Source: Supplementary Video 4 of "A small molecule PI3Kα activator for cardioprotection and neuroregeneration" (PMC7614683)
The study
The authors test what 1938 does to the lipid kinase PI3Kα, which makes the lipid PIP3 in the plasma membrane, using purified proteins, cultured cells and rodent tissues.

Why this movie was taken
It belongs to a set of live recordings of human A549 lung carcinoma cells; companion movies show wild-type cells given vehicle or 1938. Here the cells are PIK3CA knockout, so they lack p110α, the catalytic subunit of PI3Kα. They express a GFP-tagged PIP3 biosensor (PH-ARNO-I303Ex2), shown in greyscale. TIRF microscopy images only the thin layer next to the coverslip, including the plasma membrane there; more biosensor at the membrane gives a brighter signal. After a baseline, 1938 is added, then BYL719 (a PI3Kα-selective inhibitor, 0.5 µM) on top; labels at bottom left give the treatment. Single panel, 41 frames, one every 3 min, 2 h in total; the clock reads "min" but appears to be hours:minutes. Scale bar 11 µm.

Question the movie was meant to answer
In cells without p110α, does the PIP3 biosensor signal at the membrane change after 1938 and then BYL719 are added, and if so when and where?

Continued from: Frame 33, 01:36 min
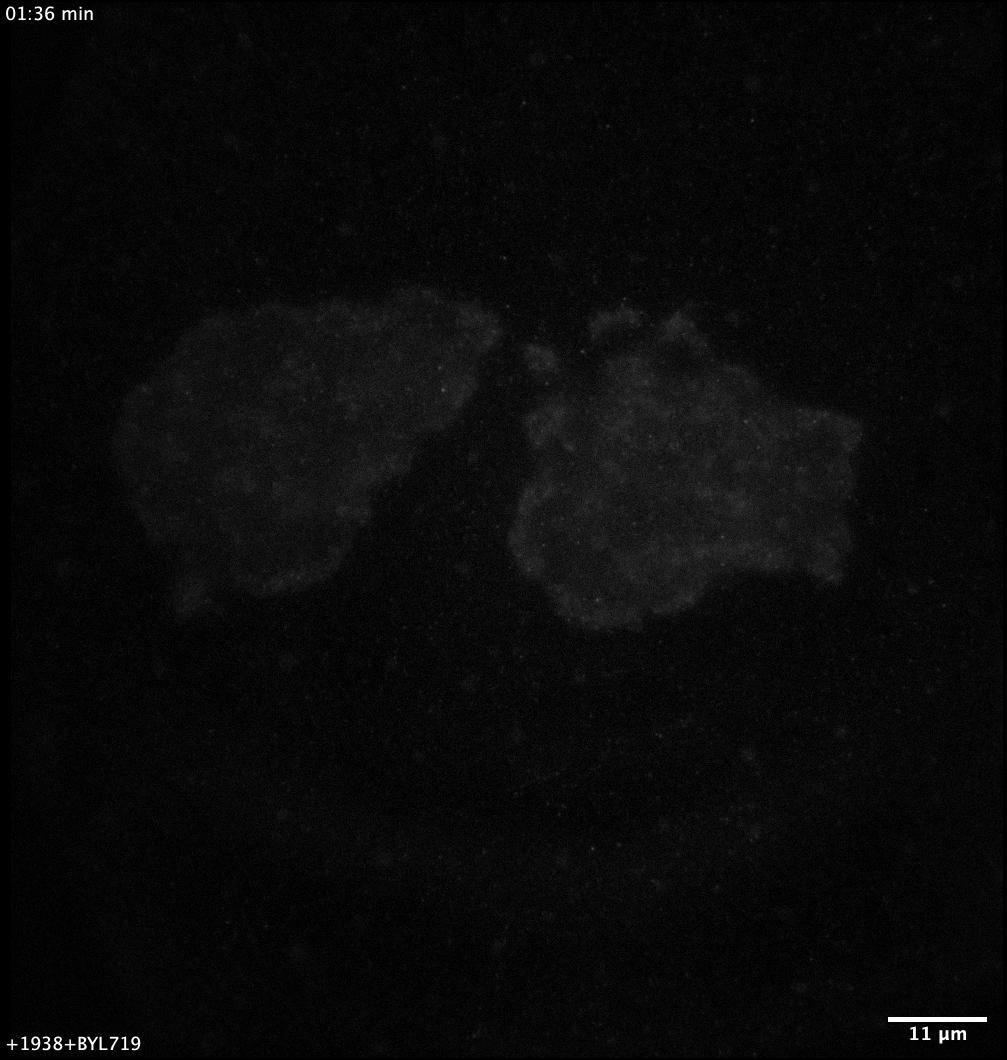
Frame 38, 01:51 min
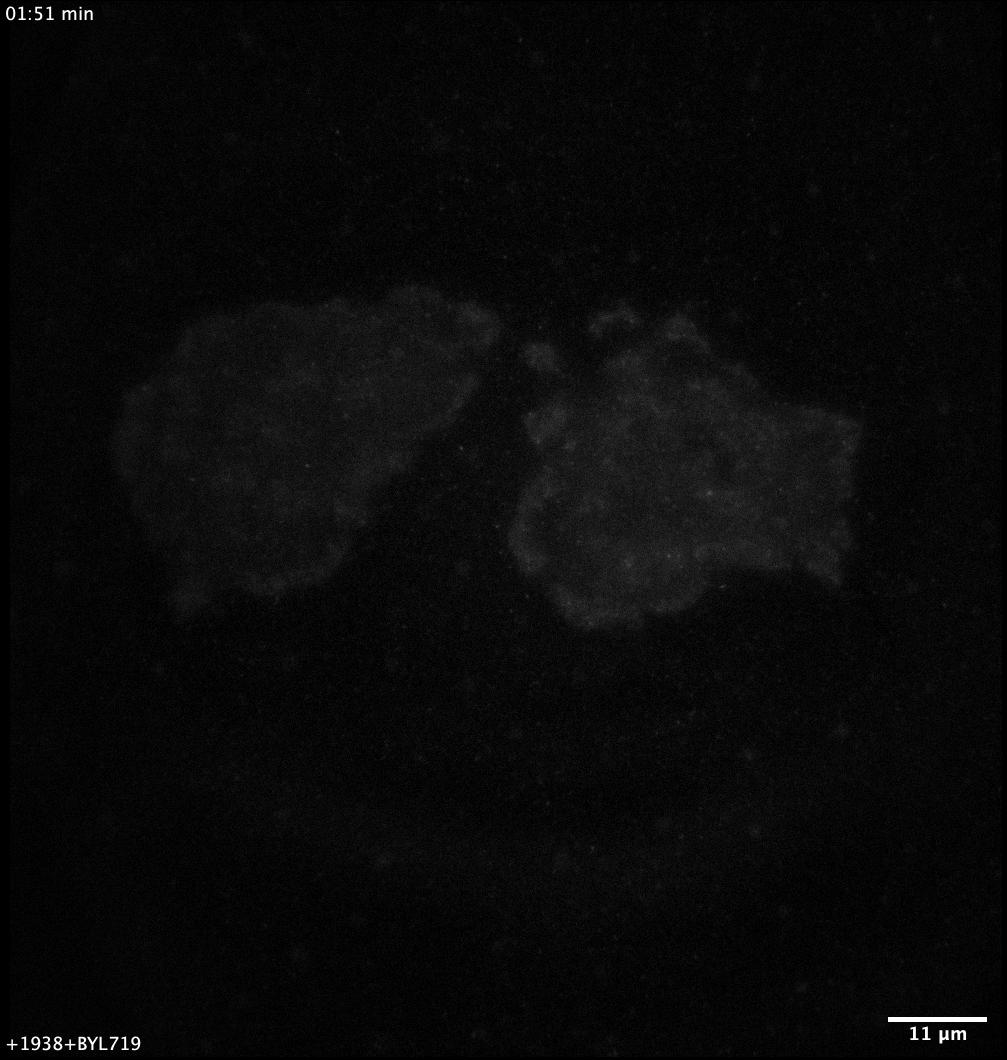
The p110α-null cells still hold their low biosensor signal after about 21 min of BYL719 on top of 1938. Neither footprint shows a sharp step down; the left cell is a few percent dimmer than at 01:36, and the right cell is almost level. A PIP3 pool made by a BYL719-sensitive kinase should have drained by now, so slow inhibition becomes a poor explanation for the lack of change. Most of the remaining glow is probably unbound biosensor, perhaps with a little PIP3 from p110β.

The band inside the right cell's lower margin persists at nearly the same strength and has not moved the edge, which supports the earlier reading of uneven contact with the glass. The arc above that cell thins a little and the gap behind its upper protrusion partly fills, probably as small contacts lift and settle. Both cells otherwise keep their outlines, so the inhibitor causes no visible retraction or loss of adhesion.

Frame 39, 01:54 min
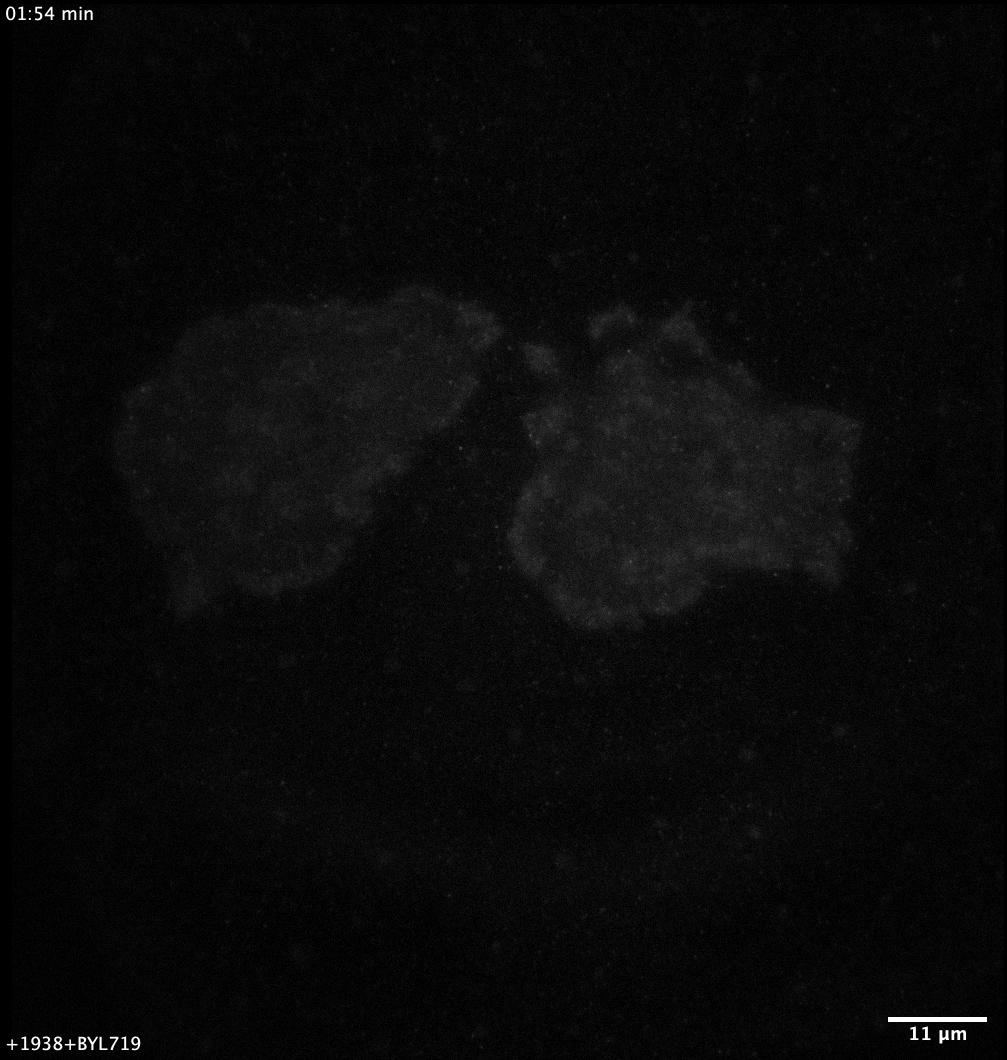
The p110α-null cells show no PIP3 response between 01:51 and 01:54, about 24 min into BYL719 on top of 1938. The left cell's basal membrane brightens by about a tenth and the right cell's by about 3%, but nearby cell-free glass brightens by several percent in the same frame, so at least part of this is an imaging flicker shared across the field. The arc above the right cell is slightly more distinct again after thinning. No patch or margin gains a band of recruitment.

Because the left cell rebounds instead of dimming further, its low value at 01:51 was probably flicker rather than the start of PIP3 loss. Both cells keep their outlines and attached patches, so nothing suggests that the inhibitor is draining a PIP3 pool or loosening adhesion. A small pool made by p110β, largely spared at this dose, still cannot be told apart from unbound biosensor.

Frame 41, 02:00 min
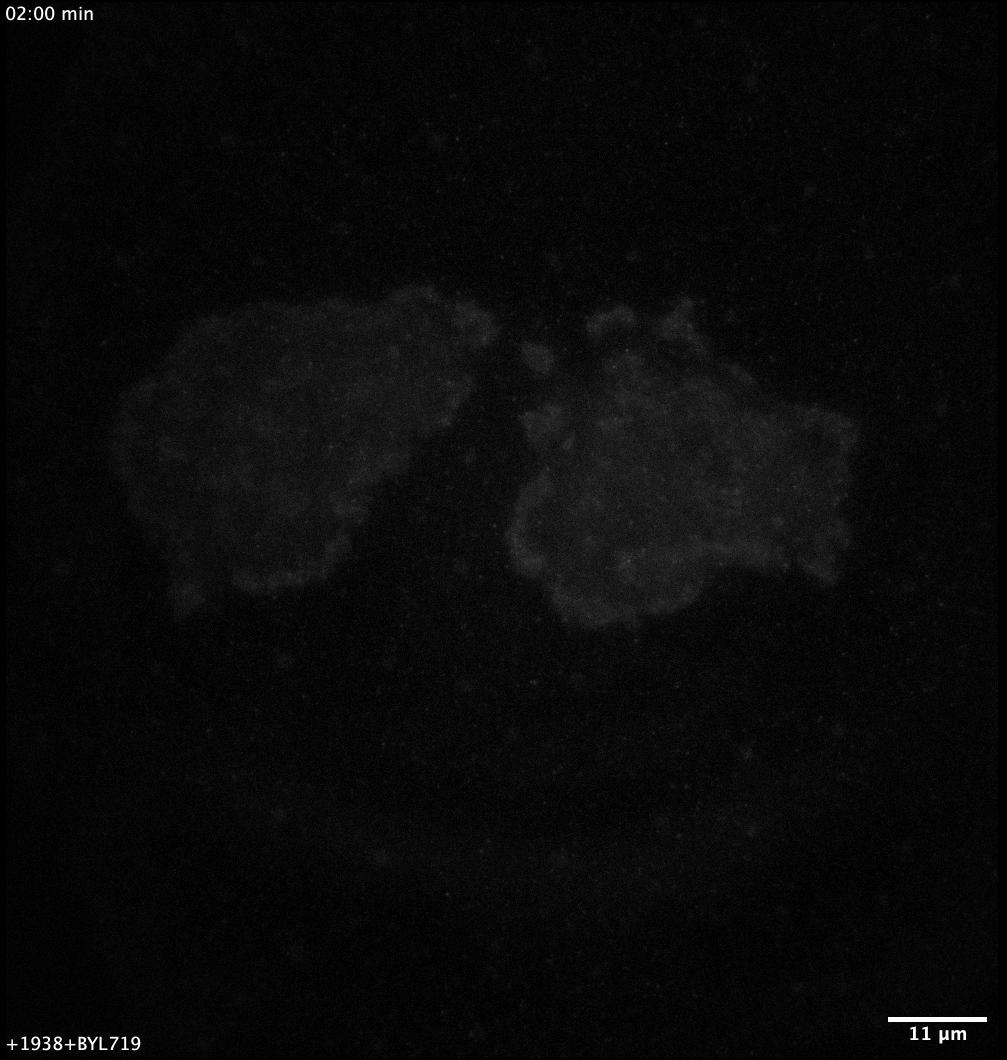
The p110α-null cells end the recording much as they began, with no detectable PIP3 response to 1938 or to about 30 min of added BYL719. Biosensor stays low and nearly even across both basal membranes at 02:00. The left cell is about 12% and the right cell about 9% dimmer than at baseline, and cell-free glass has dimmed by a similar share, so bleaching or other imaging drift is a better explanation than PIP3 loss.

The right cell's left rim is about as strong relative to the interior as in most of the recording. The sliver at its upper shoulder stands apart again while the gap behind the upper protrusion is little changed, probably another small lift of membrane behind the contact, since similar changes came and went earlier.

Across two hours, the flat signal fits 1938 needing p110α to raise PIP3, with BYL719 then having no 1938-driven pool to remove. In the wild-type companion the biosensor rose by at least 60% as 1938 was added and fell below baseline when BYL719 joined, so the reporter works in this assay. Two knockout cells without their own positive stimulus still cannot prove the point alone, and a small p110β contribution could remain hidden.

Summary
Class I PI3Ks make PIP3 at the plasma membrane and phosphatases such as PTEN remove it; the ARNO-derived biosensor binds PIP3, so net synthesis should bring more of it into the TIRF layer. Two A549 cells lacking p110α began at 00:00 with a dim, nearly even biosensor signal across their basal membranes. This glow may be largely unbound biosensor, with perhaps a little PIP3 from other isoforms. The signal drifted slowly down from baseline to the end, by about 12% in the left cell and 9% in the right, while cell-free glass dimmed by a similar share, so imaging drift is the likely cause. After the 1938 label appeared at 00:30, neither cell gained a lasting signal at 00:42, 01:12 or 01:27. After the BYL719 label appeared at 01:30, the right cell showed no step; the left cell dipped by about 5%, within a few percent of its usual flicker, and rebounded in part at 01:54. The cells kept their outlines and attached patches, while the right cell's upper shoulder and protrusion made small, reversible changes. The system stayed quiet, as expected if 1938 works through p110α.

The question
No: I saw no sustained change in membrane biosensor after 1938 or after BYL719, at the margins or across either basal membrane. Compare 00:00 and baseline frames with 00:42, 01:12 and 01:27 for 1938, and with 01:36, 01:51 and 02:00 for BYL719. Allowing for drift, a lasting rise of about 10% after 1938 would have been resolved; the fitted change was a fall of about 3% in each cell. In the wild-type companion, biosensor rose by at least 60% in the first frame labelled 1938 (part of the signal was saturated), stayed raised for an hour, and dropped below baseline in the first frame labelled BYL719; wild-type cells given vehicle only drifted down by about 7% over the same hour, and a further few percent after BYL719. That contrast supports 1938 requiring p110α. It is still two knockout cells: no positive stimulus shows that their own biosensor can respond, the movies may be displayed on different brightness scales, and BYL719 had no 1938-driven rise to reverse.

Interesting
The right cell's left rim is about 10 to 35% stronger than its interior in every frame, through both drugs. It could hold a small p110α-independent PIP3 pool, or press closer to the glass. Confidence in the rim is high, in PIP3 low. A co-expressed membrane marker, a non-binding PH mutant and a p110β inhibitor would separate these.

Both cells barely change outline in two hours. Losing p110α need not be the reason, because wild-type cells given vehicle also largely keep their outlines in the companion movie; the culture conditions might simply keep the cells quiet. The stability is clear, the cause unknown. Tracking many knockout, wild-type and p110α-rescued cells, with and without growth factor, would test it.

The right cell's upper shoulder patch brightens from 00:15 to 00:24, and its sliver stands apart from the footprint at 00:15, around 00:57 to 01:12 and again at 02:00, blending back in between. It does this before and after both drugs. Small contacts may lift and resettle without PI3Kα. Confidence in the shape changes is moderate, in lifting low. Interference reflection imaging with tagged paxillin would show whether the membrane leaves the glass while adhesions hold.

